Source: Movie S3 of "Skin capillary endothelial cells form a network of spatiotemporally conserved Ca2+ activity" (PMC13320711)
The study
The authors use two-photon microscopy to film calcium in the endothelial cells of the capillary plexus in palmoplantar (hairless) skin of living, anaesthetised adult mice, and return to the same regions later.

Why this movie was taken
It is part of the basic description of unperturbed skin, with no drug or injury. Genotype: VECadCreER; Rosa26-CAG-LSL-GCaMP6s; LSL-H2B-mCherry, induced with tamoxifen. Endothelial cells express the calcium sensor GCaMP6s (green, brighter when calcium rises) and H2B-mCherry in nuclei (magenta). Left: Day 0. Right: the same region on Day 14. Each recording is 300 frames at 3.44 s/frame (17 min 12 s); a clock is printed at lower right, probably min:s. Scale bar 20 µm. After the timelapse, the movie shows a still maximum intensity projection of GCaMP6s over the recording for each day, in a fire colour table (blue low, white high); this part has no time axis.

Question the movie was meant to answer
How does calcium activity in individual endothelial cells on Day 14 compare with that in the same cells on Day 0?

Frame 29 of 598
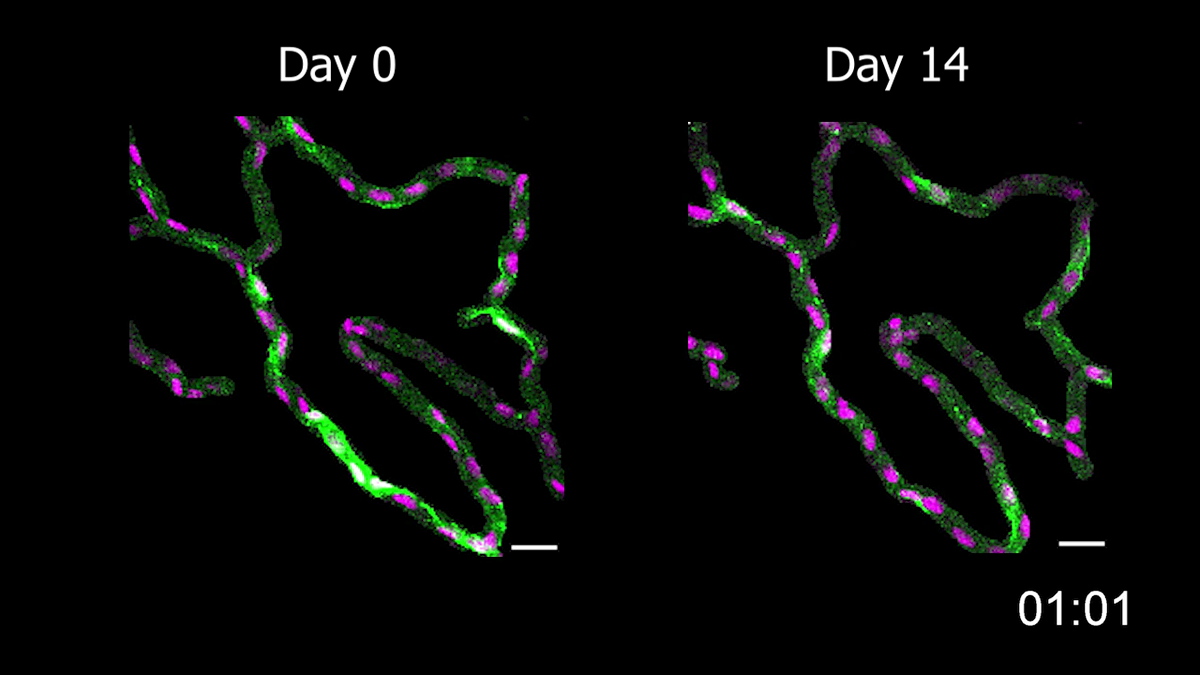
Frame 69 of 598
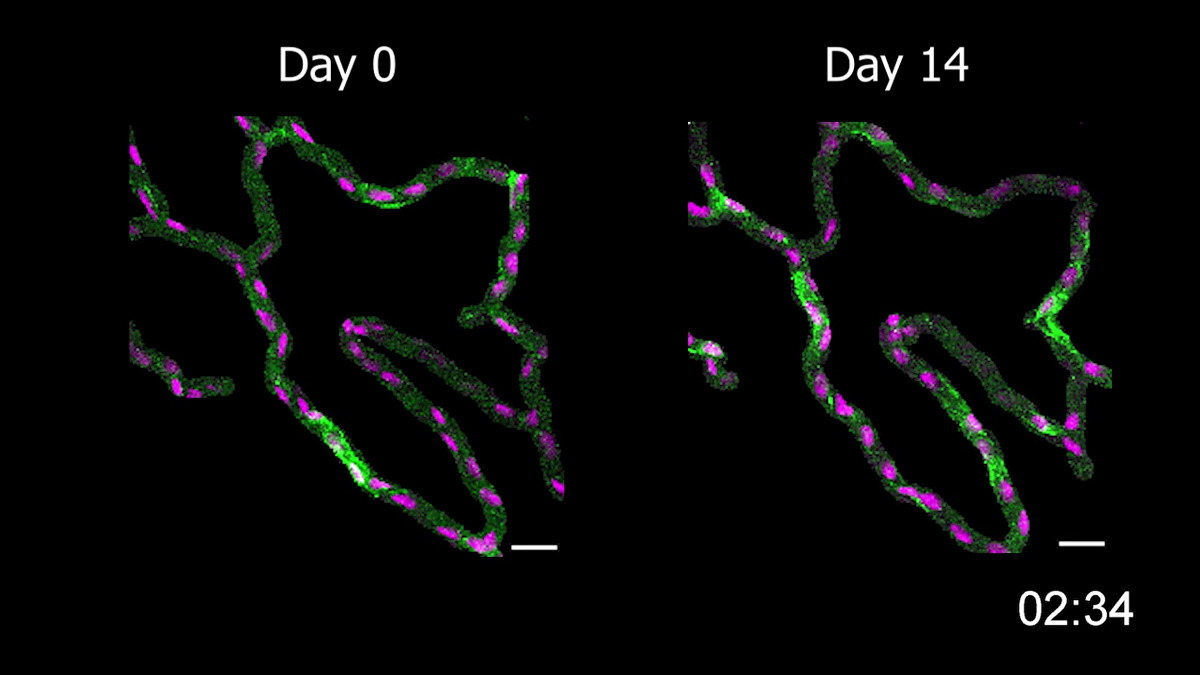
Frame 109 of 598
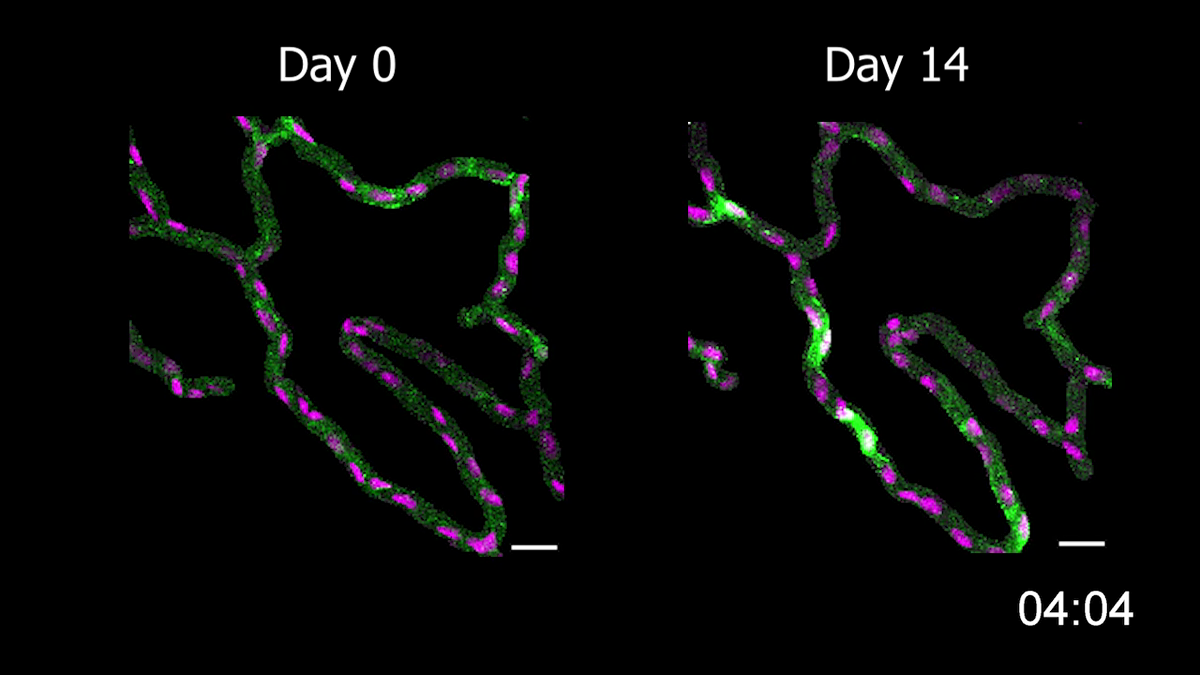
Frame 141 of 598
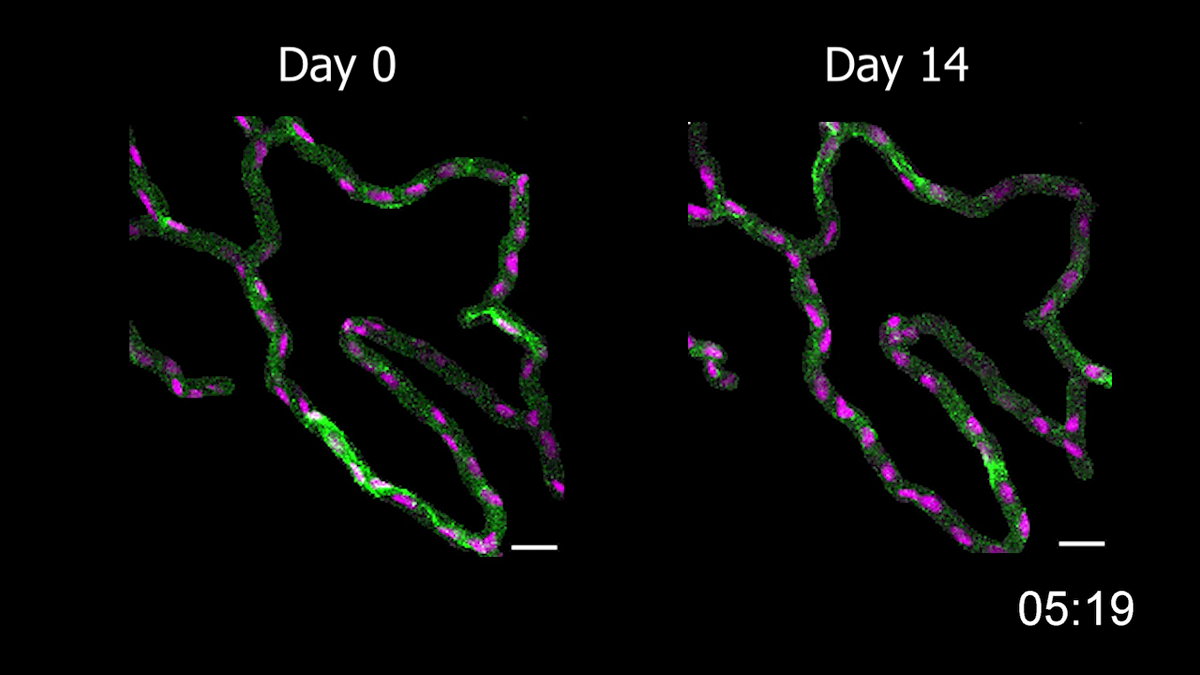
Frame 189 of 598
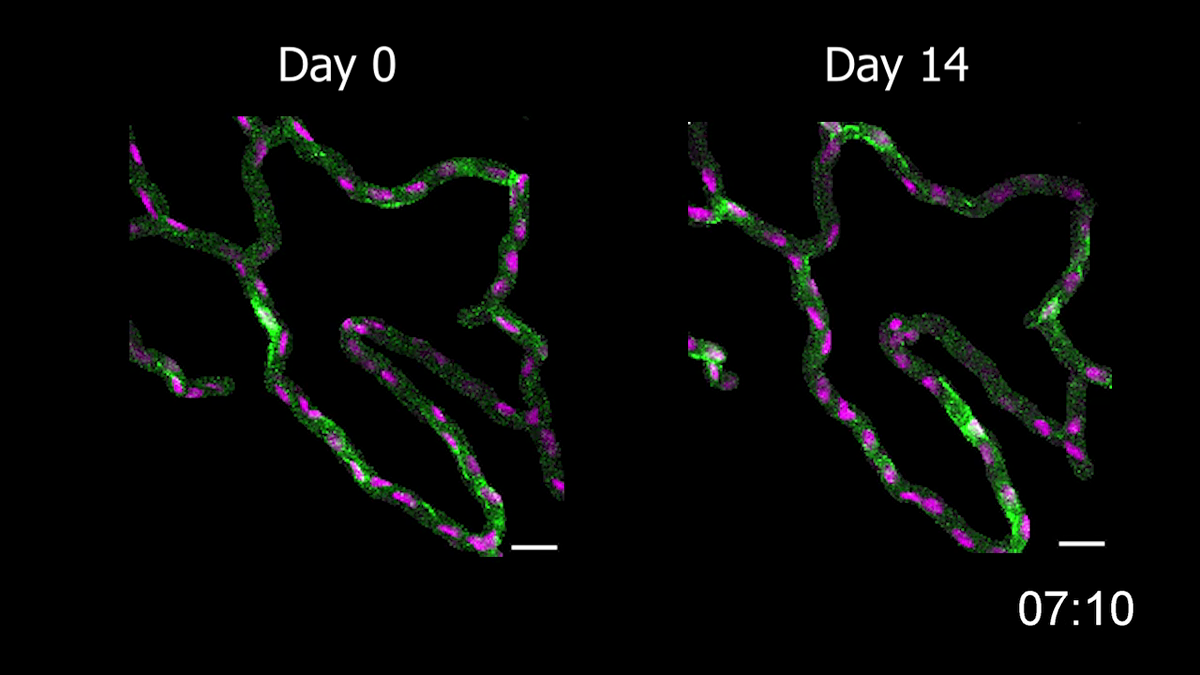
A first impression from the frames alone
A long multi-cell calcium plateau occurs on both days but in different cells of the same vessel. Seen: Day 0 lower-limb cells rise by 00:41, hold for about two minutes and shrink to a core. Day 14 upper-limb cells build from 12:29, recruit neighbours on both sides and also clear from the edges inward. Each stretch gives mostly shorter or weaker pulses on the other day. Both plateaus stand apart from the usual 12–13 s pulses. Inference: the plateau may be a temporary state any segment can enter, through a local stimulus (a flow stall, a passing immune cell, a nerve or pericyte signal), sustained calcium entry or briefly altered coupling. If so, a single session could mistake a passing state for cell identity.

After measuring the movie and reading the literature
Capillary cells share rare two-minute calcium plateaus
In one resting mouse-skin vessel, 7 neighbouring capillary cells on one day and 4 on another two weeks later held calcium high for over 100 seconds, and none of the 10 cells that could be matched did so on both days, an overlap no lower than chance could give.

Relocation of the plateau is not proven, and its cause is untested. What is seen is narrower. In one vessel of unperturbed mouse skin, where calcium pulses have a median width of 12.8 s, a stretch stays above half-maximum for 134 s on Day 0 and another for 127 s on Day 14. By a 2x-minimum rule, 7 nuclei exceed 100 s on Day 0 and 4 on Day 14. Of the 10 that can be matched by path position, none does so on both days, though one Day 14 cell had a 69 s event on Day 0. About 21 nuclei line this path, so chance alone would give no overlap about 27% of the time (arithmetic).

Neighbours join in order over 20-30 s on both days. Joint activity is far beyond a shift null on Day 0 (four or more neighbours for 110 s; null maximum 79 s). On Day 14 four neighbours overlap for only 28 s, inside the null's range (maximum 58 s), and three for 107 s, with no null run. Ending from the edges inward is clear on Day 0 and partial on Day 14.

Independent pulses merging by chance reach at most 28 and 89 s in simulation; linked bursts were not modelled. The plateaus persist in unsaturated pixels, and red falls at Day 14 nuclei, but red rises with green on Day 0, so focus is not fully excluded there.

Groups of bright patches appear in 3 of 5 movies with controls and 5 of 10 control recordings, and are absent from S2, S4 control and the S6 nifedipine region. In the S6 DMSO region about the same stretch repeats three times in 11 minutes. This speaks against a state that any segment enters equally and for local proneness within a session.

The reader's main lesson, that one session can mistake a passing state for cell identity, is already the paper's result: 0% of high-average-duration control cells kept that after 14 days, and the longest event was 134.2 s (Figs 1L and 2G). Fig. S1E plots a multi-cell block in a control raster. Its line scans, read as text, show no flow link in controls. The nearest other paper opened, PMC7935492, has slow evoked spread in brain capillaries. What remains is a description of ordered recruitment, plus a mismatch with the paper's remark that control clusters are co-active 'only for a few frames': on Day 0 four neighbours overlap for 32 frames. I score it low.

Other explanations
1. Merged ordinary pulses: about 10%. A Poisson merge of each core's own crossings gives at most 28 s (Day 0) or 89 s (Day 14) in 2,000 draws, against 134 and 127 s. Only one stretch per day was modelled, from 6 and 7 crossings, and correlated bursts were not modelled, so a linked burst is not excluded.
2. Clipping, focus or drift as the full cause: about 5%. Unsaturated pixels, small shifts and Day 14 red argue against; the Day 0 red rise argues for.
3. Fixed plateau-prone stretches sampled by chance on different days: about 35% as an account of the day difference. Supported by recurrence in S6 and the chance calculation; against, matched cells stay at 0-69 s on the other day.
4. Flow change as trigger: not testable here. The paper's line scans find no link between single events and flow in controls (text).
5. Anaesthesia, coverslip pressure or laser as trigger: not excluded.

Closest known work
PMC13320711 (source, opened) is nearest: same cells, same conclusion that long duration is not kept by the same cells, and its longest event equals what is measured here. What is left as new is only a description: ordered recruitment and the joint plateau in one vessel on two days.
PMC7935492 (opened, passages): slow, short-range intercellular calcium signals in brain capillaries needing Panx1 and P2X; similar slow spread, but evoked ex vivo by AITC or ATP.
PMC12393453 (preprint of the source), PMC12243451 and PMC9170162 (artery endothelium): abstracts only, not opened.
Six title/abstract searches found no paper on spontaneous minute-long shared plateaus in skin capillaries; this is weak evidence of absence.

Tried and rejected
First vessel path had spurs and was redrawn. Poisson merge null: against merging of independent pulses. Shift null: passed clearly on Day 0, not clearly on Day 14. Unsaturated-pixel, red-channel and registration checks: do not remove the plateaus, but red rises on Day 0. The paper's 1.5x-minimum rule on compressed video gives long runs in non-plateau cells too (289 s at Day 0 position 815; 148 s at Day 14 position 398, a Day 0 plateau cell), so it does not separate the days cleanly; the 2x rule was my choice. Single patches >=60 s also occur in S4 control (5) and S2 Day 0 (1) without forming groups. Not run: nucleus counts and onset order in S1 and S6, a null for >=3 nuclei on Day 14, any measurement of S5.

